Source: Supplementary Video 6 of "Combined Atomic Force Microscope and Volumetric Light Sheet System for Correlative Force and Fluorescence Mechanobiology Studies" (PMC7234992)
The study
The authors combine a single-objective light sheet microscope with an atomic force microscope (AFM), to image living cells in 3D while measuring the forces they exert. Here a RAW 264.7 mouse macrophage meets an IgG-coated polystyrene bead, about 6 µm across, fixed to an AFM cantilever. The bead is lowered to within about 0.5 µm of the top of the cell and the cantilever base is held there for 30 min; the bead cannot be detached from the cantilever.

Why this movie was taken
To view F-actin near the bead from a second direction. The cell expresses HaloTag F-tractin labelled with Janelia Fluor 549, which binds F-actin; the colour scale runs from dark (low) to bright (high) intensity. Each frame is a maximum-intensity projection in the xy plane, made from the side-view light sheet volume in the region of the bead. The bead channel does not appear to be shown. The printed clock is in seconds, one volume every 9.85 s, marking the end of each scan. The length of the white scale bar is not stated for the movie, nor whether the display range is constant.

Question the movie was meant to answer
How is F-actin arranged in the region of the bead, seen in the xy plane, and does this change over time?

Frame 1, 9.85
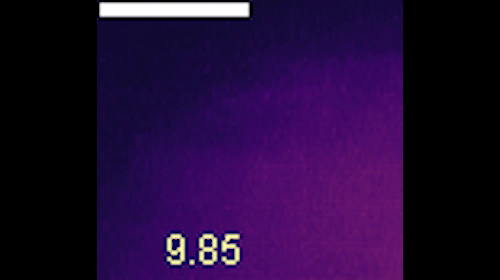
The macrophage sits beneath its target with no actin structure yet visible around the bead. In macrophages generally, Fcγ receptors bind IgG on a particle and cluster, Src-family kinases and Syk pass the signal on, and Rho-family GTPases drive Arp2/3-dependent branching of actin. The growing network pushes the membrane up around the particle as a phagocytic cup, while myosin and adhesion-like contacts are thought to help it grip and squeeze. Here the IgG bead cannot leave its cantilever, so the cell can try to engulf it but cannot carry it off, and the cantilever reports the pushing and pulling. F-tractin shows where filamentous actin accumulates, and this xy projection should reveal whether it forms a ring, a patch or separate foci about the bead.

At the end of the first scan, F-tractin signal is low and diffuse, rising smoothly toward one side, probably where more of the cell body lies, and fading across a soft border into background. No ring, arc or discrete focus stands out, so there is no detectable actin response to the bead. The smoothness cannot be taken as a resting cortex, because even the cell border is soft and this scan may simply be blurred, hiding fine ruffles.

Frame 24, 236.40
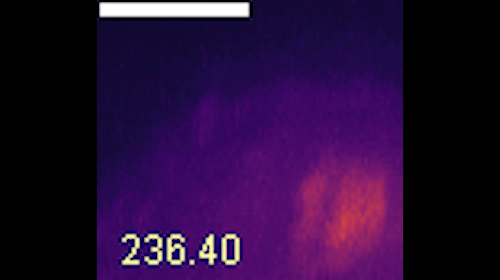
The macrophage has now assembled a dense, local F-actin structure, probably a phagocytic cup starting against the IgG bead. Until about 167 s its actin is restless but uncommitted: faint ridges and foci rise and fade near the cell border, as ruffles do. A brighter streak deeper in the cell is clearest from about 98 to 138 s and fades by 167 s. It lies close to where the cup's strongest side will form, so it may be a protrusion already probing the bead, though that is a guess.

At 177 s two separate F-tractin foci appear over the cell body, and by 187–197 s they are one broad patch. The signal surges to a first peak at 207–217 s, then eases by 236 s while staying above its 197 s level, as a narrow band beside a larger patch with a dimmer strip between. Staying in place through these swings suggests sustained polymerisation, probably Arp2/3-driven downstream of clustered Fcγ receptors, rather than another passing ruffle. The projection shows no closed ring, but the paper's 3D view of what appears to be the same cell (Supplementary Video 5) shows a raised rim emerging on the cell's top over these scans, so the two parts are probably opposite sides of a cup.

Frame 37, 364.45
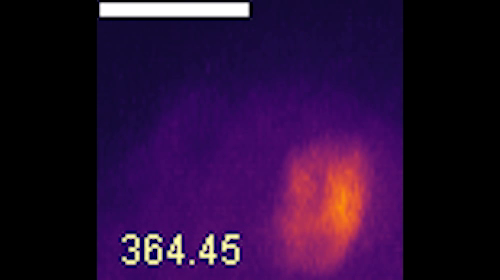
The macrophage is keeping up its local F-actin structure and adding to it, while actin elsewhere stays transient. For two more minutes the F-tractin signal holds near the same place and ends brighter and more compact, though it rises and dips between scans (weaker near 276 and 345 s, strong near 305 and 364 s), so growth is not steady. A ridge nearer the cell border appears around 256 s and fades by about 345 s, as a ruffle would. This contrast strengthens the case for sustained, probably receptor-driven actin assembly.

The narrow band and larger patch now look like unequal arms of one network, joined at one end by a broad bridge, with the dim strip between them shorter and partly filled. This could be an uneven cup wall, with more branching or contraction on one side, but no clear ring has closed and the bead's position remains unknown. The fluctuations could reflect filament turnover or pulses of assembly, or folds moving between scans.

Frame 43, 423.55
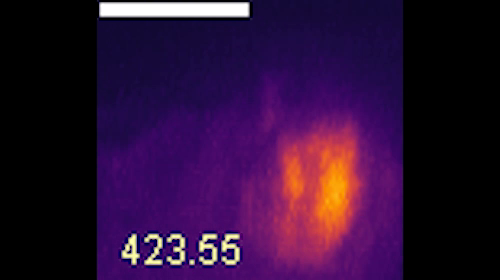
The macrophage is reinforcing the F-actin structure it already has rather than spreading it. Over this minute the F-tractin signal climbs with only small reversals, unlike the earlier dips, while the surrounding cell stays dim, so the gain is local. Both arms gain by similar amounts: the larger arm's dense core brightens and widens, and the narrow arm sharpens into a distinct band, its brightest part rising proportionally more. The end away from the cell border strengthens most in proportion. Assembly is therefore probably outpacing disassembly around much of the structure, as expected if engaged Fcγ receptors keep feeding Arp2/3 branching, though myosin could also be compacting existing filaments.

The strip between the arms brightens too but stays dimmer than either, so the partial filling I noted before was not progressive. Moderate signal now links the arms at both ends, consistent with a lopsided rim. In a projection, a cup's base would lie within the outline of its walls, leaving such a centre dim but not empty. Near the border, faint streaks still come and go, probably ruffles or thin protrusions.

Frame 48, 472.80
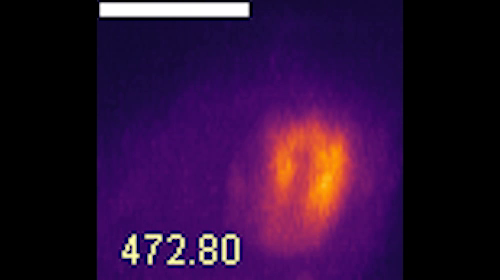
The macrophage is now redistributing F-actin around its structure more than adding to the brightest part. The larger arm dims to about 453 s and then recovers to roughly its earlier level, so the previous minute's climb has levelled off. Meanwhile the narrow arm brightens from about 443 to 463 s, and the bridge joining the arms on the side toward the cell border strengthens, most clearly by 473 s. F-tractin now outlines a horseshoe around a dim centre, with only weak signal at the opposite end.

This continuity favours one curved cup rim over two neighbouring folds, probably because assembly is spreading along membrane engaged with the IgG bead, though tilt could make an even rim look lopsided. The arms shift slightly together toward the border but keep their spacing, so the rim shows no constriction; the cell, bead or both may have moved. Outside it, faint streaks remain short-lived, consistent with ruffles.

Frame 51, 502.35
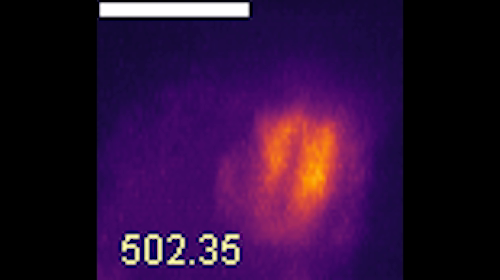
The macrophage is keeping its two F-actin arms while the link between them thins without being lost. The bridge toward the cell border weakens within about 10 s, by roughly a tenth at its dimmest point, and the dim strip extends back into it, leaving two roughly parallel bands. The bridge nonetheless stays brighter than the enclosed strip, so this is a fluctuation along a connected structure rather than a break. Local disassembly outpacing branching could explain it, as could a rim tilting or rearranging between scans. In the paper's 3D view the cup wall remains continuous over this interval, with one side brighter than the other, which supports a single lopsided rim. The larger arm keeps its dense core, dimming only slightly by 502 s.

The arms, the neighbouring faint signal and the cell's far margin all shift the same way by similar amounts, with arm spacing nearly unchanged. This points to movement of the whole cell, or drift, rather than squeezing around the bead.

Beside the narrow arm, a faint F-tractin arc persists and sharpens, while a lobe beyond the larger arm peaks near 492 s and then fades. These are probably membrane folds, the first longer-lived than the earlier streaks.

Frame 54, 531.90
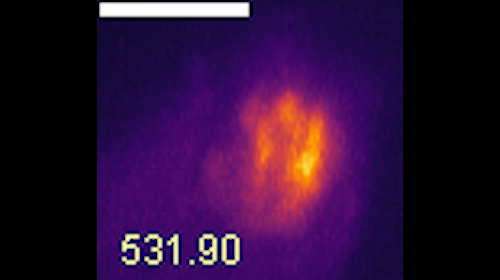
The macrophage is strengthening the link between its two F-actin arms, so the thinning I described was temporary. F-tractin signal arches across the end toward the cell border by 522 s, and by 532 s that arch carries its own focus, pushed slightly farther toward the border than the shared shift of the arms explains. The recovering link again favours one curved, remodelling cup rim, probably with branched actin repeatedly assembled and lost along it.

The larger arm's core dims slightly at 522 s, then becomes brighter and more compact, while the narrow arm thins. The dim strip largely fills between the last two scans. Actin could be gathering in the cup base or in membrane advancing over the bead, but tilt could also overlap the walls, and earlier filling reversed. Arm spacing barely changes, so there is still no sign of constriction.

The faint arc beside the narrow arm blurs and the renewed lobe beyond the larger arm fades, as ruffles would.

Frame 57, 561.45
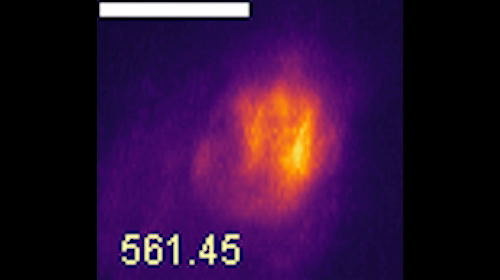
The macrophage is now sustaining the arch between its two F-actin arms and filling the space they enclose. The arch stays strong through all four scans, unlike the bridge that thinned near 483–502 s, which strengthens the case for one curved structure. Its focus first lengthens into a ridge inward beside the larger arm. A dim gap persists next to the narrow arm until about 552 s, then largely fills by 561 s, while the end away from the cell border stays weaker.

Branched actin is therefore probably accumulating in the cup base or in membrane advancing over the bead, although wall tilt or overlapping folds could look the same. The larger arm's core stretches, shortens and brightens again, suggesting remodelling within a stable zone. All parts shift together with arm spacing nearly unchanged, so squeezing is still not evident.

The faint arc beside the narrow arm sharpens again, so I was wrong to dismiss it as a fading ruffle; with the lobe opposite, it may be a longer-lived outer fold.

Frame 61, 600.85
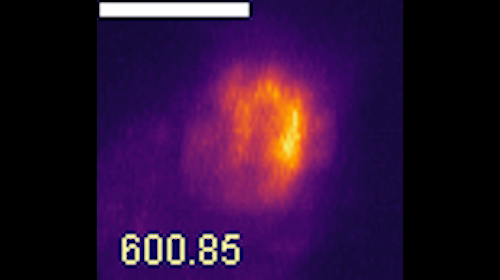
The macrophage is reshaping its F-actin into a lopsided hook, so the filling I described did not last. The dim gap beside the narrow arm reopens from the end away from the cell border by 571 s and lengthens by 581 s. Signal in the enclosed space blurs together at 591 s, but by 601 s a dimmer centre is clear again. This weakens the idea of steady accumulation in the cup base or of membrane closing over the bead.

The narrow arm sharpens to 581 s, then fades, while the larger arm's core stretches, shortens and extends again toward the arch, with which it now forms a continuous curve. Actin assembly is probably staying strongest on one side of a curved rim while turnover outpaces it on the other, though tilt could contribute. Arm spacing holds through a further shared shift, so constriction is still not evident.

The faint arc beside the narrow arm spreads into a broad, weak margin, perhaps a flattening outer fold.

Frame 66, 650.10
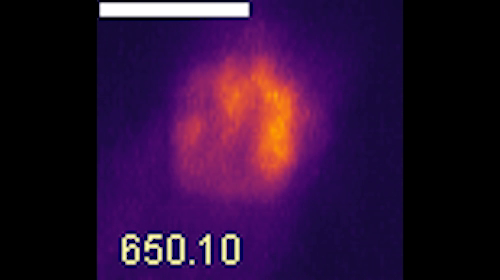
The macrophage is shifting F-actin away from its dominant arm and toward the outer margin beside the narrow arm. The larger arm's core dims almost scan by scan and loses its densest spot by 650 s, while its tail away from the cell border retracts. The narrow arm shortens to a stub near the arch, which weakens but still links the two. Meanwhile the outer margin brightens and gains a distinct focus from 640 s, so bleaching alone cannot explain the dimming. Disassembly is probably now outpacing branching in the old arms while new assembly begins at the margin, though tilt could redistribute the projected signal.

My "flattening outer fold" now looks wrong: this margin and the larger arm bound one rounded F-tractin area, with the narrow arm inside. The true cup rim may therefore be wider than the horseshoe, but with the bead unseen this is a guess. The arms again shift mostly together, any approach being too small to show squeezing.

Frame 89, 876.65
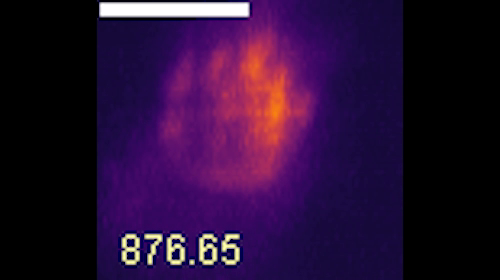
The macrophage is running down its concentrated F-actin structure in uneven steps while keeping a rounded outline. The larger arm first recovers, with a bright core at 690 s, then spreads into a broad patch that merges with the narrow arm by 729–758 s and dims to about 798 s. It re-forms as a slim, dense streak at 837 s and weakens again by 877 s. Because that streak returns locally, bleaching alone cannot explain the changes; probably bursts of assembly or compaction are interrupting net disassembly.

My proposed transfer of actin to the outer margin was wrong as a lasting trend: its focus fades by 690 s. By 877 s the narrow arm is only faint patches, while weak foci along that margin and a thin band at the end away from the cell border partly outline a dim centre. This fits a wide, lopsided cup rim, but it remains incomplete. The outline does not narrow, so there is no sign of constriction or closure.

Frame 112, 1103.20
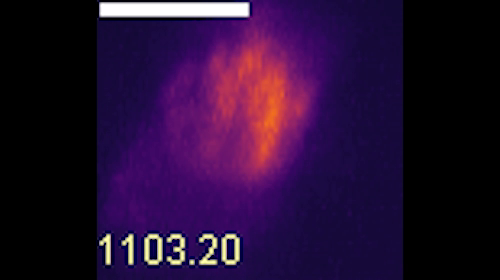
The macrophage is driving another pulse of F-actin assembly or compaction in its dominant arm, so my "running down" was premature. From 877 s the slim F-tractin streak brightens and thickens, peaking near 955–995 s and still strong at 1024 s. It then dims and spreads by 1064 s, leaving a longer, more diffuse arm at 1103 s. Recovery in the same zone suggests that local signalling, probably from engaged Fcγ receptors, keeps renewing a network that also disassembles, though myosin-driven bundling could contribute.

The narrow arm returns as a moderate band by 1103 s, rejoining the dominant arm near the arch and restoring the lopsided hook. The outer margin flickers and fades, and the thin band at the opposite end blurs away. This leaves the rim incomplete in projection, yet the paper's 3D view still shows a wide, open goblet on the cell, so the weak sectors are probably thin wall rather than missing wall. The area stays similarly broad, with no sign of closure or squeezing.

Beyond it, the dim cell edge draws inward between 995 and 1024 s and partly re-extends by 1083–1103 s, behaving like a ruffling sheet.

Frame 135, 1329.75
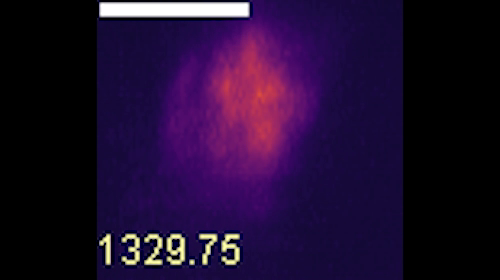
The macrophage is letting its dense F-actin arm decline slowly and drawing its two arms into one broader, weaker patch. Through about 1172 s the dominant arm holds near the level it had reached at 1103 s, about four-fifths of the last pulse's peak, so that pulse had indeed ended. It dips at 1192 s, partly recovers by 1211 s, breaks into foci near 1251 s and fades through 1290 and 1330 s. The narrow arm blurs and re-forms, and by the end its focus nearly merges with the dominant arm. Disassembly probably now outpaces branching. The surrounding signal drops mostly between about 1113 and 1192 s after long being steady, which fits a cell sheet withdrawing better than even bleaching alone, though bleaching may contribute.

The dominant arm lies slightly closer to the narrow one, yet the outer F-tractin outline barely narrows. This suggests rearrangement or overlap of the inner walls, perhaps with some myosin-driven pulling, rather than closure over the IgG bead.

The outer margin beside the narrow arm is clearer from 1143 to 1251 s, then fades. The faint cell sheet away from the arch withdraws, partly re-extends by 1182–1211 s and is weaker by 1330 s, behaving like a ruffling edge.

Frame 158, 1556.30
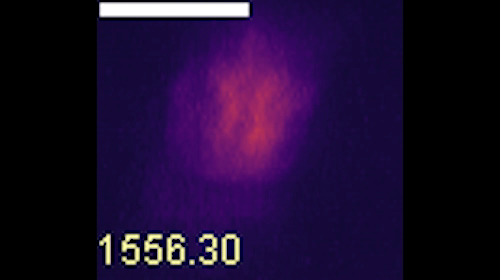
The macrophage is letting its concentrated F-actin decline further and even out between the two arms, rather than fusing them into one patch as I suggested. F-tractin stays fairly strong to about 1409 s, with the dominant arm as a broad band. By 1448 s that arm has broken up, leaving a focus near its end away from the arch. The narrow arm then strengthens by 1478 s, a slim streak returns in the dominant arm by 1517 s, and two weaker, nearly equal bands remain at 1556 s. The arch dims gradually across the interval, opening the hook at that end.

Local assembly is probably still renewing each arm, but less strongly than turnover removes filaments; bleaching may add to the overall loss. The bands lie about a third closer together than near 1240 s, while the outer flanks of the pair hold their distance. This fits actin rearranging within the same walls better than squeezing. The overall outline does narrow, by roughly a sixth, almost wholly because the dim outer margin beside the narrow arm fades and recedes. That could be a fold or cell shoulder sinking out of the imaged region as much as a cup drawing in, and closure around the IgG bead is still not evident.

The faint sheet away from the arch shrinks by 1448–1478 s and spreads again by 1556 s, showing that the cell edge is still ruffling.

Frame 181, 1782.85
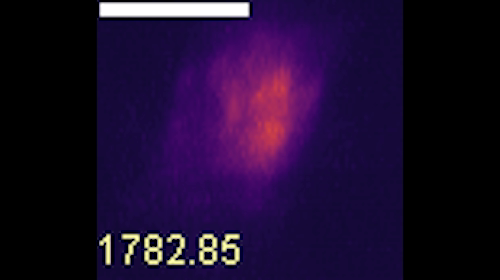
The macrophage is renewing F-actin mainly in its dominant arm, ending the even, two-band arrangement. Both arms strengthen by 1596 s, but from 1665 s the narrow one weakens to a dim patch. The dominant arm brightens, showing two foci at 1704 s, a slim streak at 1743 s and a broad, two-focus band by 1783 s. The decline I described was therefore not final, and local assembly or compaction can still outpace turnover after nearly 30 min. Probably Fcγ receptors engaged with the immovable bead keep signalling there, with myosin perhaps gathering filaments.

The arch stays weak and diffuse, and the arms lie slightly farther apart, so the movie approaches the end of the hold without a closed ring or visible squeezing. A lopsided, remodelling cup wall remains the best guess, with the bead unseen.

The faint sheet away from the arch extends outward by 1596–1665 s and then largely fades, as a ruffling edge would, while the nearby moderate signal beyond the narrow arm thins.

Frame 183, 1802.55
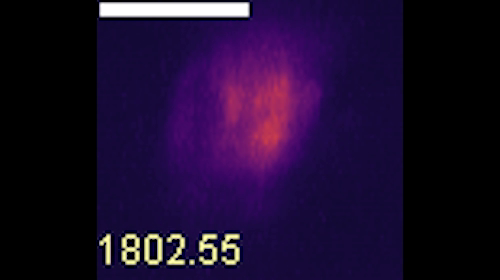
The macrophage is still maintaining its lopsided F-actin structure as the clock passes 30 min, with a small shift in balance back toward the narrow arm. That arm becomes a distinct short band over these two scans, while the dominant arm dims modestly. One of its two foci fades more than the other, and a dim strip still separates the arms. The opposite changes argue against bleaching alone, and probably reflect continued local assembly and turnover, although they are little larger than earlier scan-to-scan fluctuations.

The faintest sheet beyond the narrow arm draws in by 1793 s, leaving a smoother, rounded margin, probably as a ruffle or thin protrusion retracts.

Across the movie, F-actin arises locally within minutes, then persists as two unequal, variably linked arms without forming a stable closed ring in projection. This fits a stalled, remodelling cup on a bead that cannot be carried off. The paper's 3D view of what appears to be the same cell supports that reading over persistent dorsal folds, showing an open goblet on the cell's top to the end. The bead is not shown in either view, so how far up it the walls reach remains unknown.

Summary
In macrophages generally, Fcγ receptors bound to IgG signal through Src-family kinases and Syk to drive Arp2/3-branched actin, which pushes membrane up around a particle as a phagocytic cup. Here the bead is held by its cantilever, so the cell cannot carry it away. F-tractin was diffuse at 10 s, in a scan that may be blurred, and showed only passing ridges and foci until about 167 s. Two foci appeared at 177 s, became a patch by 187–197 s with a first peak at 207–217 s, and grew into a horseshoe of two unequal arms around a dim centre by 473 s. The link between the arms thinned near 483–502 s without being lost and strengthened by 522 s. The structure was brightest near 561–601 s, ending as a lopsided hook. Afterwards the signal declined unevenly, with the dominant arm recovering near 690, 837 and 955–1024 s and, more weakly, from about 1684 s. After about 1340 s the outline also narrowed as a dim outer margin was lost. At 1803 s two weaker arms remained. Local assembly probably kept competing with disassembly in a stalled cup, with bleaching possibly adding to the decline.

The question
In the xy plane, F-actin forms a local, uneven structure of two roughly parallel arms, at times joined at one end into a horseshoe or hook. It changes over time: diffuse at 9.85 s, a horseshoe at 472.80 s, a brighter hook at 600.85 s, a weaker hook at 1103.20 s, and two dim arms with little linking arch at 1802.55 s. No stable closed ring appears. The movie answers the question partly. Arrangement and change are clear, but without the bead channel and with depth collapsed, it cannot by itself separate cup walls from dorsal folds. The paper's 3D view of what appears to be the same cell (Supplementary Video 5) shows a rim rising on the cell's top at the same time and an open, goblet-shaped cup persisting to the end, so the arms are probably the stronger sectors of its wall. This movie measures no force. The companion trace is mostly negative after about 300 s, which by the usual AFM sign would mean a downward pull, strongest near 490 and 1180 s at about 1.1 nN. Those times are not the F-actin maxima.

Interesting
First, the same arm stays dominant in most frames. This could mean uneven receptor engagement, off-centre contact or a polarised cell; tilt could also produce it. I am confident of the asymmetry, not its cause. Imaging bead and actin in full 3D while varying bead position would test this.

Second, the dominant arm repeatedly dims and recovers in place. This could be pulsed signalling and branching, or myosin compaction. In other macrophage phagocytosis, Arp2/3-driven actin protrusions constrict the target and myosin-II acts mainly late, in cup closure (PMC8585483), so branching pulses may be likelier in a cup that stays open, but that is a guess. Short-term swings in F-actin and in the companion force trace show no clear relation. A membrane reference dye and Arp2/3 or myosin reporters with acute inhibition would help separate these.

Third, the structure shifts by about one scale-bar length between roughly 200 and 720 s, then largely holds position. In the 3D view a neighbouring cell moves the same way and stops at a similar time, so drift of the field probably contributes, and the cup's apex moves lower in that view in step. Surrounding F-tractin signal falls mainly between 1113 and 1192 s, more abruptly than bleaching alone should give, so the cell may be drawing in. My confidence in a biological cause is low. A bead and substrate reference, a membrane marker and a cell beneath an uncoated bead would test it.

